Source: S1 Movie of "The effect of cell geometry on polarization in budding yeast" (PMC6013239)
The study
The authors simulate models of Cdc42 polarization on spheres and on shapes with mating projections, and compare them with living budding yeast (Saccharomyces cerevisiae) cells of different shapes, to ask how cell shape affects the polarization site.

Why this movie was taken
It is the spherical-cell example in a set that also includes cells with short and long projections. The cell is a cla4Δ bar1Δ mutant (cla4Δ was used to obtain projections of varied length) carrying Ste20-GFP, a reporter for active Cdc42. Spherical cells were exposed to 1 µM α-factor (mating pheromone) for 30 min, then given 50 µM latrunculin A to depolymerize actin cables. Left panel: DIC; right panel: GFP fluorescence (bright = more Ste20-GFP). 60x objective. Imaging starts just after latrunculin A; one frame every 2 min for 30 min, 16 frames; the printed clock runs 00:00 to 00:30 (hours:minutes). Scale bar 2 µm in the matching figure, presumably the same here.

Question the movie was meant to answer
Where is the Ste20-GFP signal in a spherical cell after actin cables are disrupted, and what happens to its position over 30 min?

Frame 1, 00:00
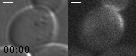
This yeast cell has broken its symmetry but not its shape: it has gathered active Cdc42 on one side of the cortex while still nearly round, with no mating projection. Ste20-GFP, a kinase that binds Cdc42-GTP, marks that domain as a broad crescent along one flank, above a weak, diffuse cytoplasmic signal. The crescent seems to continue toward the contact with a neighbouring cell, though some of the haze there may belong to the neighbour.

From other work, α-factor binds the receptor Ste2 and frees Gβγ, which recruits Far1 and the Cdc42 activator Cdc24. Bem1-based positive feedback then concentrates Cdc42-GTP into a patch. Formins at the patch nucleate actin cables, which bring in secretory vesicles, and growth there pushes out a projection. Without Bar1 the cell cannot degrade pheromone, so stimulation should persist. Losing Cla4, a related kinase, may also alter feedback on the patch.

Latrunculin A sequesters actin monomers, so cables should be collapsing, although actin is not labelled here. The test is whether signalling feedback and membrane geometry alone hold the patch in place. On a sphere, curvature offers no preferred site, so the patch could stay, wander or disperse. One frame cannot yet distinguish these.

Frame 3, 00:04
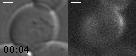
The cell keeps its polarity through the first four minutes in latrunculin, but the Cdc42 domain is being redistributed along the cortex. Ste20-GFP stays on the same flank. The arm beside the neighbouring cell is only slightly weaker at 00:02, then drops to less than half its starting strength by 00:04, so the crescent shortens from about 6 to 4 µm. By 00:04 a faint tail also reaches farther along the flank away from that contact. The brightest region has barely moved, so this looks more like loss at one edge and slight spread at the other than movement of the whole patch.

In other yeast work, latrunculin removes cables within minutes, and polarity factors exchange between patch and cytosol in about 2–4 s (PMC4728132). A surviving patch therefore suggests continued local recruitment, probably by Gβγ–Far1–Cdc24 and Bem1 feedback, rather than a static remnant. Cdc42 inactivation by GAPs, outpacing reactivation, could trim the fading arm. The cell also settles slightly in these minutes, so a focus change could contribute. It remains round, with no projection emerging.

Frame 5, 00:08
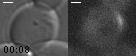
The cell is drawing its active Cdc42 into a more compact domain on the same flank instead of losing polarity. Ste20-GFP is a blurred patch at 00:06 and a slightly shorter, better-defined one by 00:08, about 2.4 µm long, with both the arm toward the neighbour and the tail on the other side mostly faded. The slight spread away from the contact noted at 00:04 was therefore not sustained. The brightest part stays within about a patch width of its earlier position, so there is no clear travel along the cortex.

Trimming from both ends would fit feedback in which the patch centre outcompetes its edges for a limited supply of Bem1–Cdc24, while GAPs inactivate Cdc42 at the margins, though a focus change could also sharpen the signal. Other work does not predict one outcome for cable loss: vesicle delivery makes pheromone-induced patches wander, so losing it could steady the site, yet latrunculin-treated yeast often disassemble and relocate their polarity clusters (PMC4728132). The cell outline remains round, with no projection.

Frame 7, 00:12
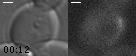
The cell keeps its polarity on the same flank, but its active Cdc42 domain is weakening. Ste20-GFP is still a compact, bright patch at 00:10, then loses nearly a third of its peak contrast by 00:12, with a faint extension along the flank away from the neighbour contact noted at the start. The patch stays about 2 µm long while it dims, so the site is fading rather than spreading out. The brightest part may have slipped slightly away from the contact, but by less than a patch length, and no second patch appears.

Loss of Ste20 from the patch now seems to exceed new binding, so Cdc42 inactivation is probably running slightly ahead of activation. Without cables, the patch should lose vesicle-delivered Cdc42 and rely more on cytosolic exchange and Bem1–Cdc24 feedback. The cytoplasmic signal falls far less than the patch, which argues against bleaching as the main cause, but focal drift could also dim it. The cell remains round, as expected if directed growth is blocked.

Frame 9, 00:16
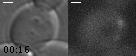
The cell still holds its polarity site, but with less Ste20-GFP. The patch is a dim, elongated band at 00:14 and a small, weak spot by 00:16, centred almost where it was at 00:12, so the slight slip suggested then did not continue. A very faint signal lies farther along the same flank, where the earlier extension was. It is close to the noise, so I would not call it a second patch.

The patch dims while the diffuse cytoplasmic signal stays about the same, so its contrast falls. Bleaching alone should dim both, although autofluorescence could mask this. Net release of Ste20 into the cytosol, probably as less Cdc42-GTP is maintained, would fit, but so would the patch drifting out of focus. That the remnant stays put suggests feedback still renews Cdc42-GTP at the original site, with too little drive to widen the domain or move it. The cell outline is unchanged.

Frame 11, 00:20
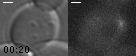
The cell nearly loses its polarity site and then starts to rebuild it in the same place. Ste20-GFP thins to a faint band along the flank at 00:18, its weakest point so far, with under a third of the peak contrast it had at 00:00. By 00:20 it gathers into a compact patch that stands out more clearly than at 00:16. Its centre is at most a fraction of a patch length from where it was, and the faint signal farther along the flank has not grown into a rival patch.

The dimming from 00:12 now looks more like part of a fluctuation than a one-way decline. Bleaching cannot reverse, so the rebound reflects either renewed Ste20 binding or the patch returning to focus; the cell's outline shows no matching change in sharpness, which favours binding. Bem1–Cdc24 feedback, probably biased by Gβγ–Far1, could then be re-amplifying residual Cdc42-GTP. That would give the site a short memory without cables, on a cell that is still round.

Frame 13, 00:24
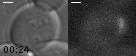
The cell is enlarging its active Cdc42 domain at the original site, so the recovery that began at 00:20 continues. Ste20-GFP lengthens along the flank by 00:22, with little gain in peak brightness, and by 00:24 it forms a clearly stronger crescent of about 2.2 µm. The crescent extends on both sides of the earlier patch, so its centre shifts only slightly and the site has broadened rather than travelled. No separate patch appears elsewhere.

The diffuse cytoplasmic signal looks slightly weaker as the crescent strengthens, which would fit Ste20 moving from cytosol to cortex as Cdc42-GTP rises, though bleaching would weaken it too and a focus shift remains possible. Bem1–Cdc24 feedback is probably regaining ground over GAPs, without cable-borne delivery. At 00:16 I suggested too little drive to widen the domain; that was at most temporary. The cell is still round. The flank under the domain lies only 0.1–0.15 µm farther out than at 00:20, too little to call growth.

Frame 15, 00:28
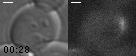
The cell stops lengthening its active Cdc42 domain but goes on strengthening it at the same site. Ste20-GFP is a sharper ridge at 00:26 and a patch with a bright core and diffuse edges by 00:28. It stays about 2.3 µm long, as at 00:24, while its peak contrast rises by about a sixth, mostly by 00:26. The peak shifts by only a small fraction of the patch length, and no rival appears elsewhere on the cortex. The gain made by 00:24 is therefore held rather than reversed.

Local Bem1–Cdc24 feedback probably keeps adding Cdc42-GTP to the core while GAPs and competition for Bem1–Cdc24 cap its width. The movie cannot show whether pheromone signalling or the feedback itself anchors the site.

Inside the cell, granules rearrange and a curved boundary, possibly a vacuole edge, becomes visible. Diffusion without cables could explain this, but so could a focus change, which would also alter patch sharpness. The flank beneath the patch sits about 0.1 µm farther out, too little to call growth; the cell has no projection.

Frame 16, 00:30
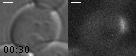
The cell ends the half hour still polarized on its original flank, with active Cdc42 concentrated in its strongest patch since 00:04. Between 00:28 and 00:30 Ste20-GFP brightens by nearly a fifth in a ridge about 2.6 µm long. Its centre shifts by a small fraction of that length, away from the first neighbour contact, so I would not call it travel. The flank beneath has crept outward by another 0.05 µm or so, continuing the hint at 00:28; slow residual growth, rotation and drift all remain possible.

Over the whole movie, peak contrast falls to under a third and recovers almost fully, while the peak moves only about 1 µm. Since polarity proteins turn over within seconds in other yeast work (PMC4728132), continued recruitment, probably through Bem1–Cdc24 feedback, best explains a site that outlasts the expected cable loss. A nearly uniform sphere would offer little geometric reason to relocate, but pheromone-dependent cues could also anchor the patch. One cell, without an untreated control, cannot separate these.

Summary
This yeast cell keeps one site of active Cdc42 through half an hour in latrunculin, although the site's size and strength change greatly. From other work, pheromone receptors direct Cdc24 to the cortex through Gβγ–Far1 (PMC9027094), Bem1 feedback amplifies Cdc42-GTP, and actin cables feed growth there. Ste20-GFP reports the resulting domain.

At 00:00 the domain is a crescent about 6 µm long that seems to reach the neighbour contact. It loses most of that arm between 00:02 and 00:08 and becomes a patch of 2–2.5 µm. The patch fades to its weakest at 00:18, with under a third of its starting peak contrast, then strengthens from 00:20 to 00:30, when the peak is almost back to its starting value. The arm does not return. No lasting second patch forms, and no projection emerges.

Continued recruitment, probably through Bem1–Cdc24 feedback, best explains a site that outlasts the expected cable loss. Single-plane imaging means focus may contribute to the swings, and bleaching to the cytoplasmic signal, which falls by about a third. Actin and the feedback proteins were not imaged.

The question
Ste20-GFP lies on one flank of the nearly spherical cell and stays there for 30 min. Its peak ends about 1 µm farther from the neighbour contact than at 00:00, less than one patch length. The centre of the whole domain shifts more, about 2 µm, mainly because the arm is lost. Frames 00:00, 00:08, 00:24 and 00:30 show this best; 00:18 shows the same site nearly lost in the background.

The movie answers clearly where the signal is and that it does not travel far in this cell. The companion movies show the contrast: in the short-projection cell the signal leaves the tip and a new cap overtakes it on the far side of the cell body by 00:18, while in the long-projection cell it stays at the tip. Why the sphere holds its site is only partly answered: one cell of each shape cannot establish the role of geometry, and small movements cannot be separated from changes in focus or cell position.

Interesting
1. The domain fades until 00:18 and then recovers. The cell outline does not change sharpness with it, and the tip signal of the long-projection cell also dips (about 00:06–00:12) and recovers, so focus alone is a less likely cause. In other work, latrunculin-treated yeast repeatedly disassemble and reassemble polarity clusters (PMC4728132). Competing feedbacks could do this; Cla4 phosphorylates Cdc24 and blocks its stimulation by Bem1 (PMC5386590), so a dip without Cla4 would need another source. Confidence is moderate. Z-stacks with a membrane marker, and comparison with *CLA4* cells, would test it.

2. The flank beneath the patch creeps outward by about 0.5 µm between 00:08 and 00:30, mostly after 00:16, while the cell as a whole widens by only about 0.25 µm. Slow residual growth is possible, as are rotation and drift. Confidence is low. Stained cell walls and phalloidin checks for remaining actin would help.

3. The arm beside the neighbour is mostly gone by 00:08. Cdc42 might have been lost near the contact, or the signal may have been the neighbour's or left focus; the cell outline's appearance does change in these minutes. If the neighbour is a sibling, bud-site landmarks could bias the site. Confidence is low. Test with bud-scar staining, isolated cells and *rsr1Δ*.

